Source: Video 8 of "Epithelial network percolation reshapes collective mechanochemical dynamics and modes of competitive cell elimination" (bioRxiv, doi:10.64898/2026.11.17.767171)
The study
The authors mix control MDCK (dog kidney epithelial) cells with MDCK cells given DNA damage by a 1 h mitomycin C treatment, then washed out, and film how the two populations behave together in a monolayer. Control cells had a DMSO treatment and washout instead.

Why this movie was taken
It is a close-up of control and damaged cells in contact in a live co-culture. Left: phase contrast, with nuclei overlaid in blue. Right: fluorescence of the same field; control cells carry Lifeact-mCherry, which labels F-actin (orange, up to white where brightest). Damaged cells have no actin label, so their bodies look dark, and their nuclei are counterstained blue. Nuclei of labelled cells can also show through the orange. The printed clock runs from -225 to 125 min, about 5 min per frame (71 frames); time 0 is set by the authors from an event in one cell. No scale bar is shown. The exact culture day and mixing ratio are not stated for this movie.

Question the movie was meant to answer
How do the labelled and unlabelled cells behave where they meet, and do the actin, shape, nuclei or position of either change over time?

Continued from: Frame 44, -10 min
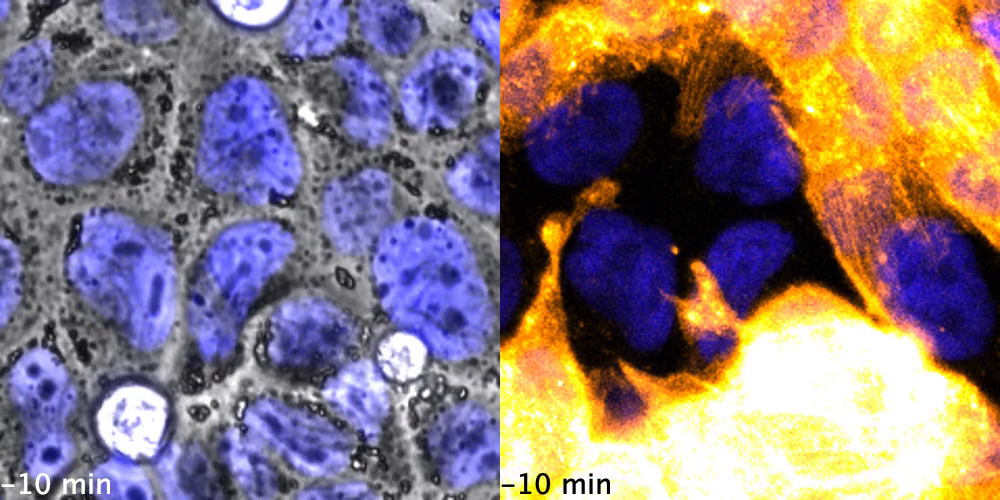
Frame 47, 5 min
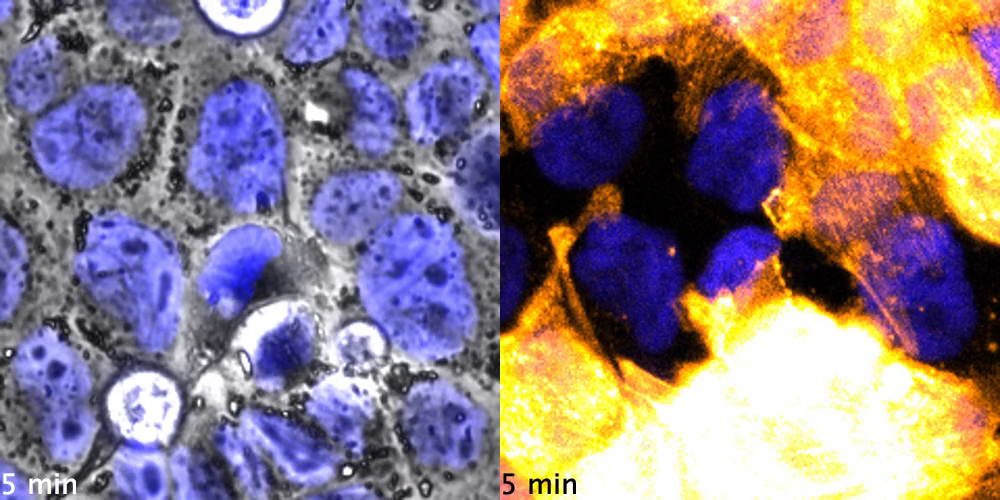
The lower damaged cell abruptly starts to collapse, and its control neighbours move in from two sides. Little changes until -5 min. By 0 min its long, bent nucleus has lost about a third of its area while staining nearly half as brightly again, its nucleoli are no longer distinct, and a phase-bright outline surrounds it. This fits early death or extrusion, with chromatin compaction and the cell body contracting or lifting. Caspase activity and height are not shown, and the nucleus has not fragmented.

The control stump, still overlapping the nucleus's lower end, shortens into blunt lobes as this happens. Only by 5 min does a thin, actin-rimmed sheet spread from its side over the nucleus, while another lamella with a jagged, actin-rich front arrives from the opposite border. Collapse is thus visible before the main advance, although earlier squeezing could have contributed. Surrounding damaged nuclei shift slightly inward, suggesting traction from the shrinking cell or invasion of freed space.

The adjoining control cell rounds up with a phase-bright rim, but its marker stays within one nucleus, so squeezing or detachment is likelier than mitosis. By contrast, a control cell at the far edge of view rounds up, gains bright actin and by -5 min has nuclear marker throughout the cell, so it is probably entering mitosis.

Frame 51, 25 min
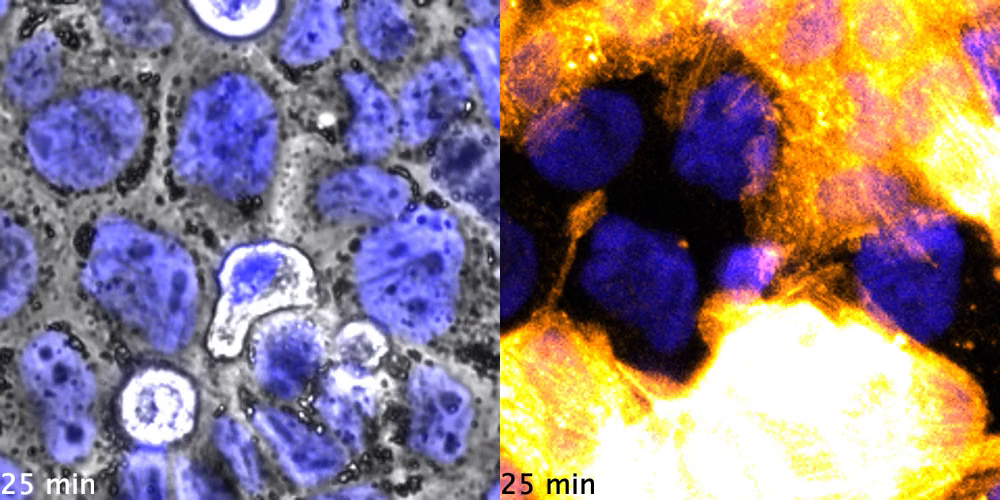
The dying or detaching damaged cell is now expelled while control neighbours close the space beneath or around it. Its nucleus stays condensed at about the size reached at 0-5 min, then becomes rounder by 15 min. Between 15 and 25 min the cell body abruptly becomes phase-bright and sharply outlined, with a tail joined to it by 25 min. The tail may be a last attachment or a large bleb. This strengthens the case for extrusion, probably apical, although height and caspase activity remain unmeasured.

The thin control sheet over the nucleus at 5 min mostly withdraws by 10 min. The more sustained advance comes from the opposite control border, whose lamella crosses the exposed gap and meets the lower control cells by 25 min, when actin fibres span the contact. In other MDCK extrusions, neighbours combine basal lamellipodia with actomyosin cables that can be partial [PMC7810754]; here crawling is evident, but no complete ring is.

The crossed arms shrink to one thin, knobbed arm. The adjoining control cell loses much of its bright rim and its nucleus stays whole throughout, arguing against mitosis. The rounded control cell at the edge of view keeps its marker dispersed and its actin bright, as expected during division.

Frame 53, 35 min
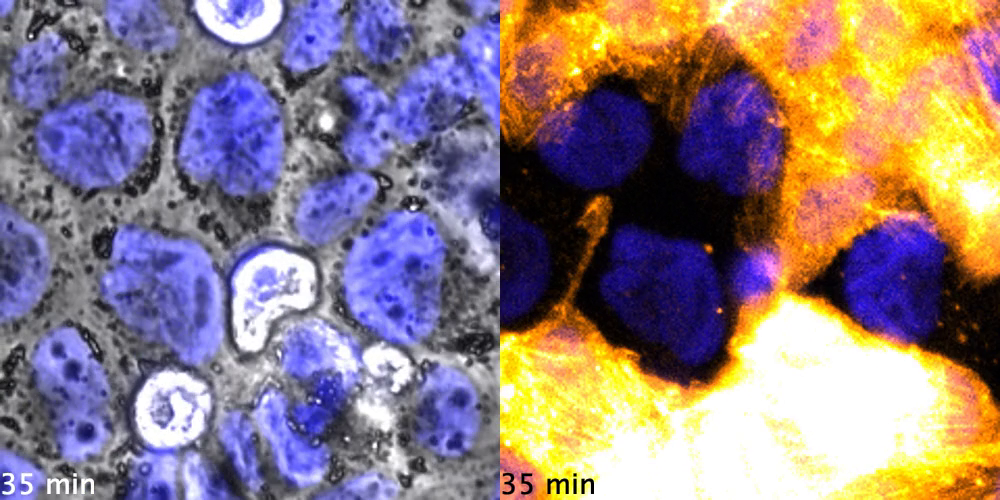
The control cells consolidate the closure beside the departing damaged cell, turning a crawling front into a tighter contact. The loose fibres spanning this contact at 25 min are reduced to a few straight bundles by 30 min. By 35 min the two control borders meet at a sharp point, separating the extruding cell from the large damaged cell beyond. Bundling and contraction of actin probably take up the slack, though myosin is unlabelled and still no complete ring is visible.

A control nucleus behind this front shifts toward the site and turns oblique, so the whole cell body is moving in, not just its lamella. Large damaged nuclei on both sides also converge, so damaged neighbours join the rearrangement. On the far one, the streaked control sheet retracts to a cap.

The extruding cell draws its tail into a bean-shaped, phase-bright body, favouring a bleb or released attachment. Its nuclear signal blurs, consistent with lifting. In the crowded control group, the nucleus below the adjoining control cell is replaced within 5 min by a dense, lobed nuclear mass, probably a second cell dying; saturated actin hides whose it is. At the edge of view, the rounded control cell relaxes and a nucleus begins to re-form, as at mitotic exit.

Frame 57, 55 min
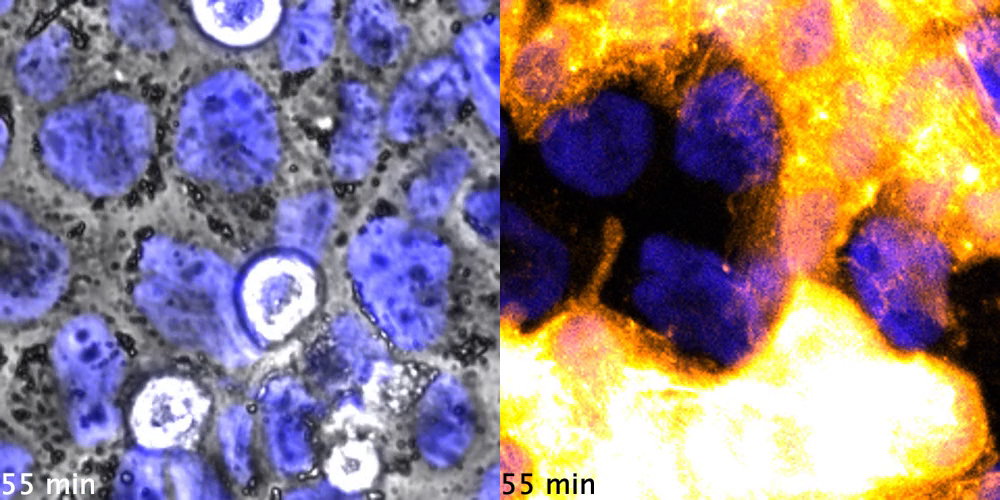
The extruding damaged cell finishes rounding while both damaged and control neighbours occupy its former place. Its bean-shaped body becomes a teardrop by 45 min and a phase-bright sphere by 55 min, as its nuclear signal stays blurred and fades. The large damaged nucleus beside it slides inward until it lies partly beneath this body in projection. That overlap strengthens the case for apical extrusion, though height is still unmeasured.

On the opposite side, the control nucleus behind the closure turns upright and moves down to the contact, so the narrow point becomes a broader cellular bridge. A thin control sheet also spreads below the tall damaged nucleus. Probably crawling and tissue tension both contribute; no complete actin ring appears.

Probing continues: a control lamella caps the far damaged nucleus by 45 min, then spreads down it in streaks, while the knobbed arm shortens. Among the lower control cells, the dense nuclear mass breaks into several bright bodies by 40 min and a phase-bright sphere appears by 50 min, which fits apoptotic fragmentation, though the dying cell's identity is unresolved. At the edge of view, the control cell that had rounded now shows two small nuclei by 40-45 min with bright actin concentrated between them, so it has divided. Control cells thus still add to their number nearby.

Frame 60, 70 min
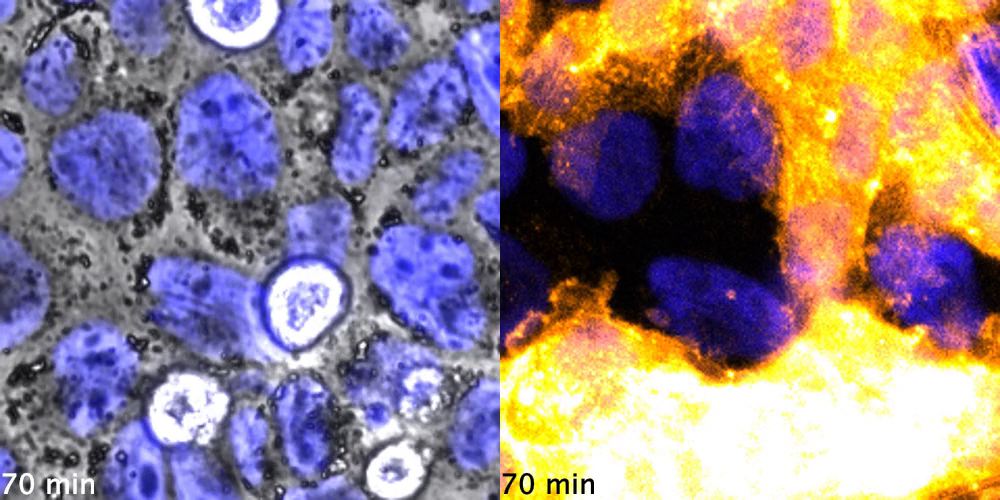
The damaged cell's expulsion is essentially complete, and its control neighbours now shift as a group while resuming probing elsewhere. The rounded body stays phase-bright and moves along with the layer, so it probably still rests on or adheres to it. The lower control cells slide toward the far damaged cell, their nuclei moving too, and by 60 min their rounded border has filled much of the exposed corner. This looks more like collective movement than lamellipodia alone, although tissue tension could contribute.

The control sheet below the tall damaged nucleus frays into fibres by 65 min and withdraws by 70 min, leaving the closure bridge in place. The large damaged nucleus beside the expelled body becomes a smoother, tilted oval, perhaps because local load changes.

Probing has moved to other damaged cells. Curled ruffles climb the far nucleus's lower end as its streaked cover recedes, and a lamella covers about half of the upper nucleus. The knobbed arm shortens into a ruffling base. None of these remaining nuclei compacts.

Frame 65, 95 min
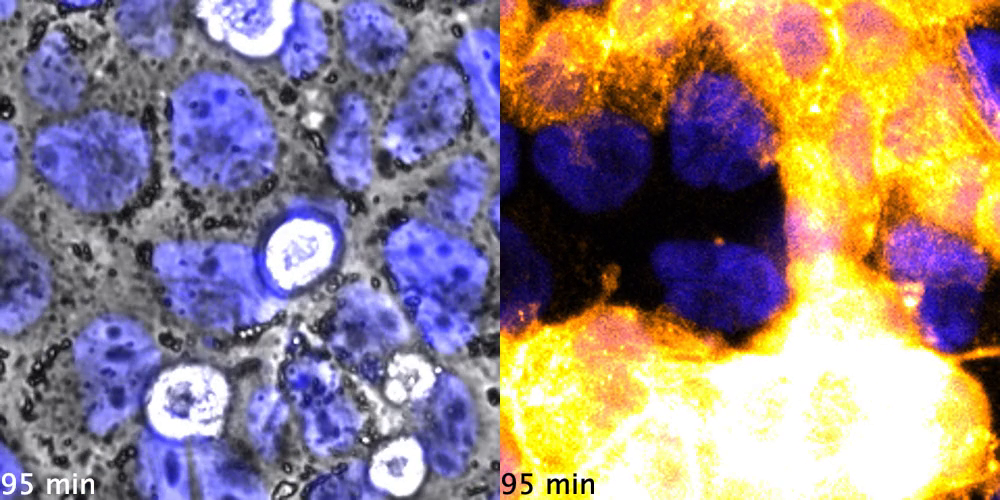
The control cells now move their bodies, not just protrusions, into the vacated site, so the closure becomes a broad cellular bridge. From about 80 min a bright wedge rises from the lower population, and a control nucleus climbs with it toward the expelled body. Beside the far damaged nucleus, the bright group's outer border rounds inward, exposing a gap crossed by an actin strand by 95 min. This suggests coordinated inward movement or tension rather than simple spreading.

The rounded body shifts farther than the damaged nucleus beside it, consistent with loose attachment above the layer; that nucleus turns from oblique to nearly horizontal.

Probing continues. Curled ruffles to one side recede to a small knobbed arm, while the half-cover on the upper nucleus withdraws by 85 min before a thin finger returns, where the nucleus becomes notched. On the far nucleus, actin gathers into a dense flank patch by 90 min. Its cleft appearance probably reflects local deformation or overlap, since phase contrast shows no fragmentation or compaction.

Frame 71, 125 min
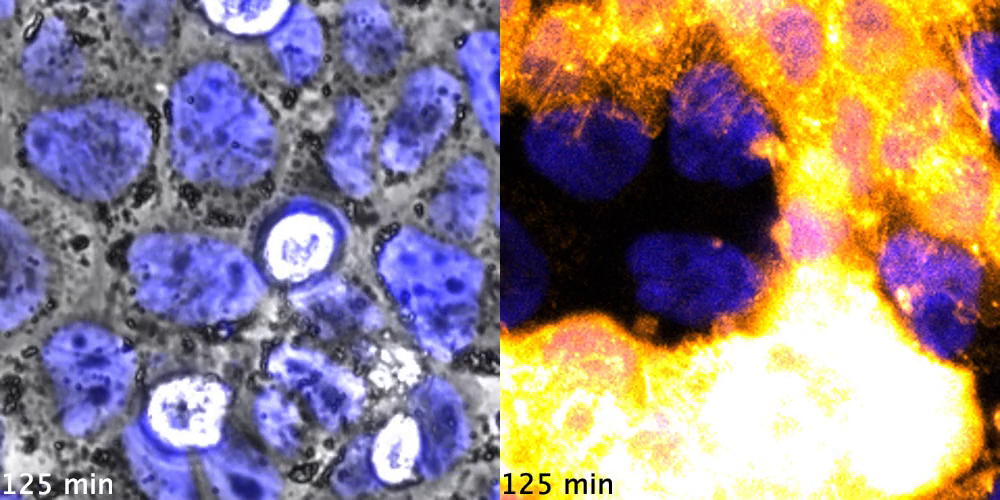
The control cells hold the closed site as a stable bridge, while probing continues around the remaining damaged cells. The bright wedge and its control nucleus stay pressed up beside the expelled body, which itself now hardly moves. The damaged nucleus on the other side slides away and becomes a smoother oval, so that body is not tied to this neighbour.

On the far damaged nucleus, the dense actin patch uncurls into a loop at 100 min, then shrinks. A thin ruffled sheet covers about half the nucleus by 120 min and has partly curled back by 125 min. The nucleus looks continuous when cover thins, supporting overlap rather than a true cleft. Next to it, actin briefly fills the gap beneath the strand at 105 min, then the strand recoils to a spike and largely disappears.

The knobbed arm is lost by 120 min, while streaked control sheets again cap an upper nucleus, whose notch fills out. Among the lower cells, one phase-bright sphere breaks into granules, favouring dead material.

Only one damaged cell is clearly expelled here; repeated contact alone did not remove the others.

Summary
Healthy control cells continually probe DNA-damaged neighbours with actin-rich protrusions while sharing one epithelial sheet. From -225 min, their lamellipodia spread over or beneath damaged cells within minutes, then opened and withdrew, often leaving narrow arms (-170 to -85 min). Rapid actin assembly with local retraction and adhesion probably drives this cycle. The damaged cells kept large nuclei, some of which bent or notched and later recovered.

After a large control advance at -45 to -35 min, the lower damaged nucleus was repeatedly deformed, and at -15 to -5 min it was constricted where a control stump crossed it. By 0 min it had lost about a third of its area and stained more brightly. The cell became phase-bright by 25 min and a sphere by 55 min, consistent with apical extrusion, although height was not measured. Control lamellae met beside it by 25 min. Control cell bodies followed, with a control nucleus climbing into the site from about 80 min, leaving a stable bridge at 125 min. Neighbouring damaged nuclei also shifted inward, and the other followed damaged cells stayed in the layer. Meanwhile a control cell at the edge of view divided (-5 to 45 min), another probably did (-65 to -25 min), and a cell within the crowded control group probably died (35 to 50 min).

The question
The movie answers this partly. It clearly shows that labelled control cells repeatedly send dynamic protrusions across the border (-225, -135 and -45 min), that some damaged nuclei change shape and position, and that one damaged cell compacts and is apparently expelled while control cells occupy its place (0, 25 and 125 min). Protrusions preceded this loss by hours and one still overlapped the nucleus as it collapsed, but the main closing advance followed the start of collapse.

It does not show that protrusions cause expulsion: there is one event, and other cells contacted for as long remained. Damaged-cell actin is unlabelled, so their own protrusions or contraction would be invisible. Depth, force and caspase activity are unmeasured, and damaged-only or control-only mosaics are needed for comparison.

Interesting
1. Control sheets repeatedly become knob-tipped arms (-170, -85 min). Adhesion may hold the tips while unsupported membrane retracts. The pattern is clear, the mechanism a guess. Image paxillin and myosin in 3D, and inhibit Arp2/3 or myosin selectively in control cells.

2. Damaged nuclei bend and notch, often reversibly, sometimes as control sheets advance or withdraw (-45 to -25 min), and one was constricted under or over a control stump just before it collapsed (-15 to -5 min). This could reflect neighbour-imposed load, with softer nuclei possibly contributing. I am moderately sure of the deformation but unsure of its source, since the curved nucleus also became concave without a broad sheet. Combine traction microscopy with lamin A/C and damaged-cell actin labelling, then ablate individual protrusions.

3. Only one of several contacted damaged cells left, and its collapse preceded the main closing advance, with no complete control actin ring visible. Its internal state may set the threshold, with crawling mainly closing the site; in other MDCK layers basal lamellipodia seal beneath the dying cell alongside partial actin cables [PMC7810754]. Confidence is low from one event. Score many cells with p53, caspase and calcium reporters, use z-stacks, and block control-cell Rac or damaged-cell caspases separately.

